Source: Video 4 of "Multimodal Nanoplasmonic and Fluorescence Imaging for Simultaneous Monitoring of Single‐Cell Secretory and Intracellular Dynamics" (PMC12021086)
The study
The authors combine a label-free gold nanohole sensor, which detects molecules secreted around a cell, with four-channel fluorescence microscopy of the same living cell. Single cells sit in open-top polymer microwells and are imaged from above with a 40X water-dipping objective at 37 °C.

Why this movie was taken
It is one channel of the first demonstration, on a single IgM-secreting rat B2A2 hybridoma cell stained live for nucleus, Golgi apparatus and ATP. From the text, video order and colour, this is the Golgi channel (green: Golgi green detection reagent, a dye). The solid white line is the cell boundary segmented from bright-field images; the dashed circle is not explained but probably marks the microwell (sensing wells are 150 µm across). Fluorescence is background-corrected and pixels outside the cell outline are set to zero. One panel; frames every 15 min, clock 0 to 360 min; no scale bar.

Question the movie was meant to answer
Where is the Golgi dye signal inside the cell, and how do its position and intensity behave over the recording?

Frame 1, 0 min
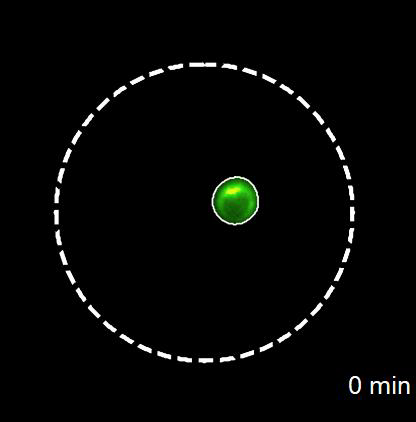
This hybridoma, a fusion of an antibody-making B cell with a myeloma cell, sits alone in its well and works as a secretory factory. In such cells, IgM is known to be assembled early in the secretory pathway, have some of its sugars processed in the Golgi [PMC5291101], and leave in carriers that fuse with the plasma membrane. In lymphocytes such as T cells, the centrosome and Golgi lie close together beside the nucleus [PMC5837996], in cytoplasm to one side of it. The dye reports where Golgi-type membranes lie and how much dye they hold; it does not measure IgM traffic, which the nanohole sensor follows outside the cell. The recording asks whether this compartment stays put, moves or changes in brightness over six hours.

At the start the cell is round and apparently unpolarised in outline, yet its interior is clearly polarised: the dye concentrates in one compact, off-centre patch, as expected of a single juxtanuclear Golgi. The dimmer rounded area beside it, edged by moderate signal, is the nucleus, which the companion nuclear stain of this cell places there, pushing stained cytoplasm aside. Weaker signal fills the rest of the cell, probably dye in other membranes plus out-of-focus light. The companion bright-field view shows that the dashed circle lies well inside the well wall; if the wall is 150 µm across, the cell measures about 18-19 µm.

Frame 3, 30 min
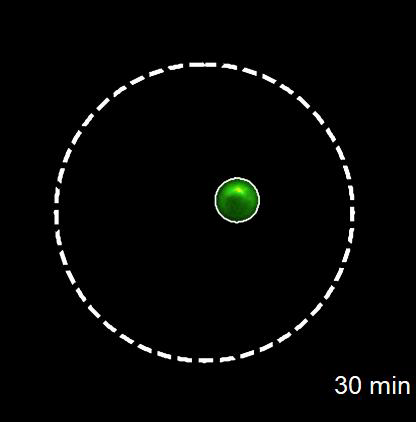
The hybridoma keeps its Golgi as a single compact body beside the probable nucleus, on the same side of the cell, while the membranes it marks lose dye signal. The patch goes from a bar to a smaller bright core with weaker shoulders curving over the dim nuclear area, as a ribbon draped on a nucleus would look from above. Its peak slides about 2 µm sideways relative to the cell outline, which a slight roll of this round cell or a small shift of the centrosome could produce.

The fading includes the rest of the cytoplasm, notably the stained rim flanking the nucleus. A cell-wide loss fits bleaching, dye leaving the membranes or a focus change better than Golgi dispersal, which should brighten the surrounding cytoplasm as the patch shrinks. It therefore says nothing yet about IgM export. The cell stays round and barely moves, with no sign of crawling or division; its slightly smaller outline is close to segmentation error.

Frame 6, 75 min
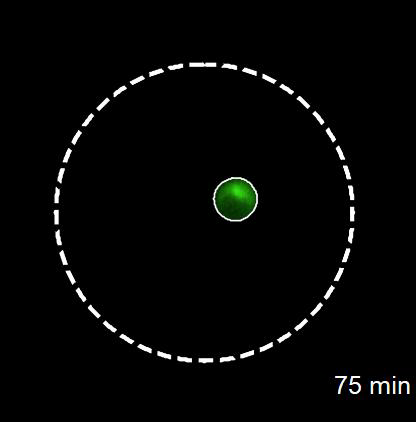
The hybridoma still holds its Golgi as one juxtanuclear cluster, but the cluster is reshaped beside the nucleus while dye signal continues to fall. The ribbon that draped over the nucleus with shoulders on both sides loses one shoulder and becomes an oblique streak, its long axis running from near the cell edge along the other flank of the nucleus. Its peak ends about 1 µm nearer the cell centre. The change builds over 45 to 60 min and persists, so it is unlikely to be flicker. In the companion nuclear stain the nucleus turns by only about 5° over the same time, so ribbon remodelling, or a Golgi sliding over the nucleus, fits better than nucleus and Golgi turning together.

The cluster also broadens to roughly twice its area as its core loses nearly 30% of its signal, against little more than 10% in the cytoplasm beyond the nucleus. Uniform bleaching would not do this; dye spreading from the core, a loosening ribbon or part of the cluster leaving focus would. No scattered Golgi fragments appear. The nuclear area fades with the core, and its border is vague in this channel. The cell stays round and nearly stationary.

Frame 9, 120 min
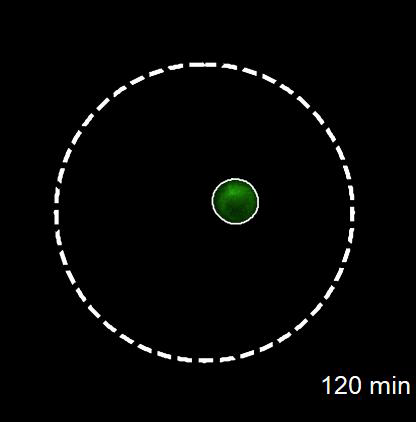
The hybridoma's Golgi begins to swing back counterclockwise together with the nucleus, while its signal drops steeply. The cluster broadens a little until 90 min, then fades by 120 min to a weak, blurred cap, its peak displaced by about 2 µm and lying nearer the cell edge. It moves about 25° around the cell between 90 and 120 min. The companion nuclear stain shows the nucleus shifting about 35° and its chromatin pattern turning about 30° the same way, so this is a coupled turn rather than a misplaced faint peak.

The Golgi core loses about 30% of its signal between 75 and 120 min, but so does the cytoplasm beside it, while the area over the nucleus loses under 10%. The Golgi therefore does not fade selectively; the difference between Golgi side and nuclear side shrinks. The companion ATP stain also becomes less one-sided then, and the nucleus moves nearer the cell centre. A turn partly out of the image plane, bringing Golgi and nucleus into overlap, would explain all three, on top of continuing bleaching or dye loss. No discrete fragments resolve.

The outline widens gradually, from about 17 to 18 µm, roughly its starting size. Slight swelling or flattening could do this, but segmentation drift could too.

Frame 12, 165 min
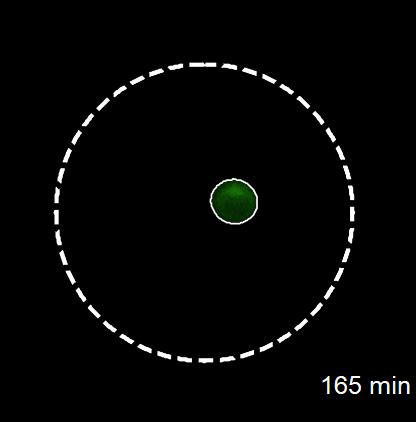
The hybridoma's Golgi and nucleus swing together one way and back again while dye signal falls throughout the cell. The weak, smooth cap moves a further 35-40° counterclockwise by 135 min, about 2 µm, then returns clockwise through 150 min to end slightly past its 120 min position. The companion nuclear stain shows the nucleus and its chromatin pattern reversing at the same time, so the excursion is a real rocking of the cell or its interior rather than a misplaced weak peak. There is no lasting relocation in this interval.

The core loses nearly 30% of its signal, and the cytoplasm and nuclear area each about a quarter, including the stained flanks beside the nucleus. So nearly uniform a loss fits bleaching or dye leaving the cell, rather than dye passing from the Golgi into other membranes that stay stained, though defocus could contribute. An intact, polarised Golgi remains plausible, with no resolved fragments; IgM output cannot be inferred from this channel. The cell's size and position barely change.

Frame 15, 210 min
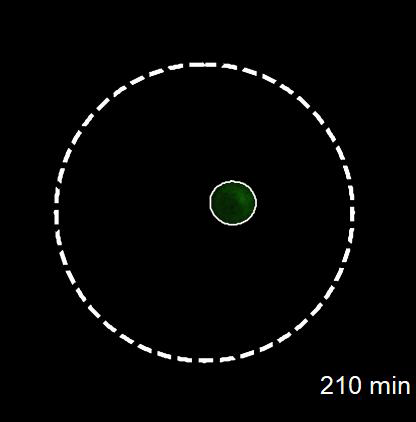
The hybridoma's Golgi keeps moving clockwise around the cell, extending the turn that began after 135 min and carrying it well beyond its earlier place. The weak cap shifts stepwise in one direction at 180, 195 and 210 min, ending about 4 µm away, roughly 50° around the cell centre. Unlike the earlier swing, it does not return within this interval.

The nucleus, seen in this cell's companion nuclear stain, moves about 60° around the centre in the same sense, so it still lies opposite the Golgi, and its chromatin pattern turns clockwise too. Nucleus and Golgi therefore turn as a unit, probably with the centrosome, either with the whole round cell or inside a still cortex. The smooth outline, displaced by less than 1 µm, offers no landmark to tell which. A Golgi sliding alone over the nucleus does not fit.

Dye signal keeps falling in both Golgi and cytoplasm, most on the side the Golgi is leaving. Continued bleaching or dye loss probably combines with the turn there. By 210 min the Golgi is only a faint crescent, though still one-sided, without resolved fragments.

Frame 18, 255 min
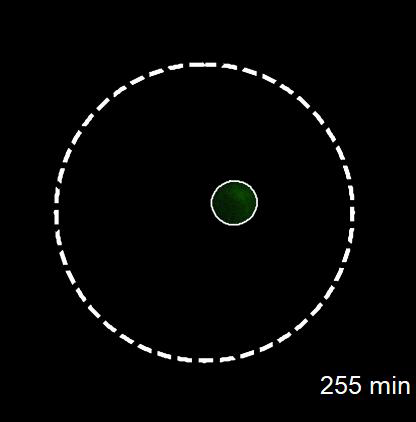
The hybridoma's clockwise turn stops, and its Golgi and nucleus rock back slightly before settling. The faint cap holds at 225 min, then appears about 20° or 1.5 µm counterclockwise at 240 min and stays near there at 255 min. The shift alone is close to the error for so flat a peak, but the companion nuclear stain shows the nucleus moving back by about the same angle at the same time, so a small real reversal is likely. Most of the displacement from the earlier turn remains. The nucleus still lies opposite the cap, although its border is now too vague to trace in this channel.

Dye signal slips further, by just over a tenth, more gradually than during the steep early loss and to a similar degree in cap and cytoplasm. Slow bleaching or dye leakage from a shrinking pool would do this. The cap remaining visible above the cytoplasm argues against complete Golgi dispersal, although fine fragmentation would not resolve here. The cell stays round, at nearly constant size, and shifts by less than 1 µm.

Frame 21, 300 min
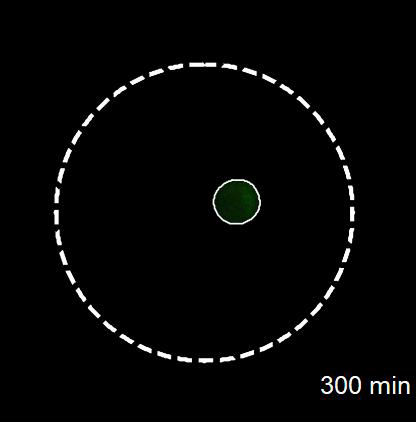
The hybridoma's Golgi stays in place until about 285 min, then moves clockwise again. Its faint cap barely changes direction at 270 and 285 min; between 285 and 300 min it steps by nearly 20°, about 1.5 µm, ending closer to the flank. The companion nuclear stain shows the nucleus pausing and then stepping by the same angle, so the move is more than misplacement of a weak peak. Nucleus and Golgi are still turning together, with the whole round cell or inside it.

The dimmer territory still occupies the cell's opposite side, where that stain places the nucleus, though no nuclear border can be traced in the Golgi channel. The cell also shifts about 1 µm toward the side where the Golgi lies, mostly between 270 and 285 min, which weak adhesion or a passive nudge could explain as well as active movement.

Dye signal declines by nearly a fifth in cap and cytoplasm alike, consistent with continued bleaching or dye loss. The Golgi remains one-sided, without resolved fragments.

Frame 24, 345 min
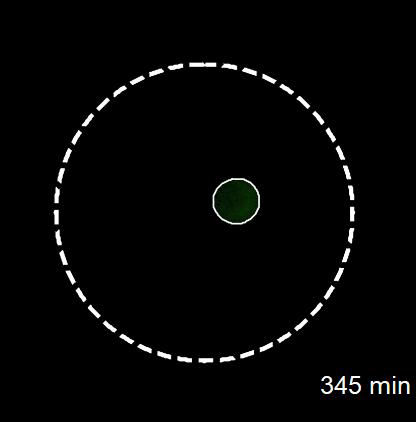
The hybridoma's interior turns steadily clockwise through this interval, carrying the Golgi side to the next flank. The faint cap advances at 315, 330 and 345 min, by about 50° or 4 µm in all. The companion nuclear stain shows the nucleus moving about 15-20° per 15 min the same way, and the ATP stain's cytoplasmic side follows, so the travel is not just fading of the cap's leading part. With the earlier shifts, Golgi and nucleus have made more than a quarter turn since 165 min. Because cytoplasm, nucleus and Golgi move together, rolling of the cell or turning of its whole interior fits better than a nucleus spinning alone.

The cap is now a broad, low arc, barely above the cytoplasm, as dye loss or bleaching continues. The ATP stain makes a similar arc, so part of it may simply be cytoplasm displaced by the nucleus, and the Golgi's exact place within it is uncertain. The ribbon may also be spreading or lying out of focus, but no separate fragments resolve. The cell remains nearly round and of similar size, with shifts under 1 µm, so there is no sign of migration or division.

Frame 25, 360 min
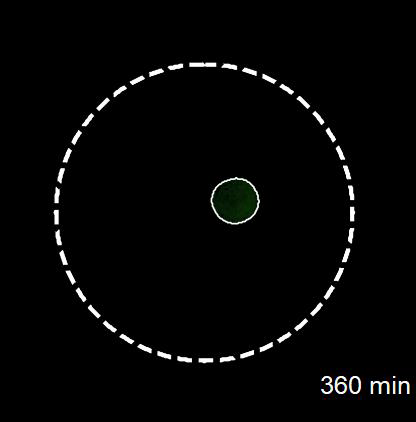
The hybridoma's Golgi side stays on the flank it had reached, with no clear further turn. The faint arc still faces that side at 360 min, within a few degrees of its 345 min direction, so the relocation was not a one-frame misplacement. The companion nuclear stain keeps the nucleus opposite, and any small nuclear shift is within its measurement error. This ends, or at least pauses, the steady clockwise turn. The peak within so flat an arc is not meaningful.

Dye signal falls only about 5%, as expected late in bleaching or dye loss, when little is left to lose. The outline is no less round than in many earlier frames, and the cell shifts only about 0.5 µm, so neither shape change nor crawling is evident.

Over six hours, the Golgi signal remains one-sided while losing about 80% of its brightness and moving around the cell with the nucleus. Neither trend by itself measures IgM secretion.

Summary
This hybridoma secretes IgM. In such cells, IgM passes from endoplasmic reticulum through the Golgi to the plasma membrane; the dye marks Golgi-type membranes, not that traffic. At 0 min the round cell, about 18 µm across if its well is 150 µm wide, holds one compact, off-centre Golgi cluster beside the nucleus. By 75 min the cluster has broadened into an oblique streak, and dye signal has fallen across the cell. Golgi and nucleus swing counterclockwise between 90 and 135 min, then reverse and turn clockwise until 210 min. They rock back slightly by 240 min, pause until about 285 min, and turn clockwise again to the next flank by 345 min. Dye signal falls throughout, more slowly late on. The nucleus, seen in the companion stain of the same cell, stays opposite the Golgi. The cell barely travels and does not divide.

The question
The movie answers this largely. The dye is concentrated in one off-centre, juxtanuclear cluster, clearest at 0-75 min, with weaker signal through the cytoplasm. Its mean intensity falls by about 80% over six hours, as 0, 75, 210 and 360 min show. The enriched region stays on one side of the cell but moves around it, back and forth at first and then by more than a quarter turn clockwise from 165 to 345 min. The companion nuclear stain confirms these turns; the Golgi's exact place in the faint 345-360 min arc is uncertain, because the ATP stain makes a similar arc. The movie cannot show whether fading reflects bleaching, dye loss, defocus or Golgi change. The companion ATP dye fades by a similar fraction, which makes a Golgi-specific loss less likely. IgM secretion cannot be read from this channel: in the companion sensor recording, secreted signal builds up around the cell while the Golgi dye fades.

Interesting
First, Golgi and nucleus turn together in episodes, with reversals, inside a nearly stationary outline. The chromatin pattern and the ATP-stained cytoplasm turn with them. I am confident of the movement, not its cause: the whole cell may roll, or its interior may turn inside a still cortex. Surface beads with nuclear and centrosome markers in 3D would separate these, and nocodazole or dynein inhibition would test microtubule dependence.

Second, the Golgi side loses contrast against the nuclear side at 90-120 min, while the ATP stain also becomes less one-sided and the nucleus moves toward the cell centre. A turn partly out of the image plane probably explains this better than Golgi dispersal; confidence is moderate. Earlier, at 30-75 min, the core fades faster than the cytoplasm and broadens with little nuclear turn, so dye spreading or ribbon loosening is possible then. A genetically encoded Golgi marker imaged in z-stacks, with unilluminated stained controls, would test both.

Third, the marked membranes remain one-sided throughout, perhaps because centrosomal microtubules hold the Golgi together beside the nucleus. I am fairly sure of the asymmetry but unsure of ribbon integrity late on. Fixing cells at 360 min for GM130 and tubulin would test it, and spatially resolved nanohole data could show whether IgM release favours that side.

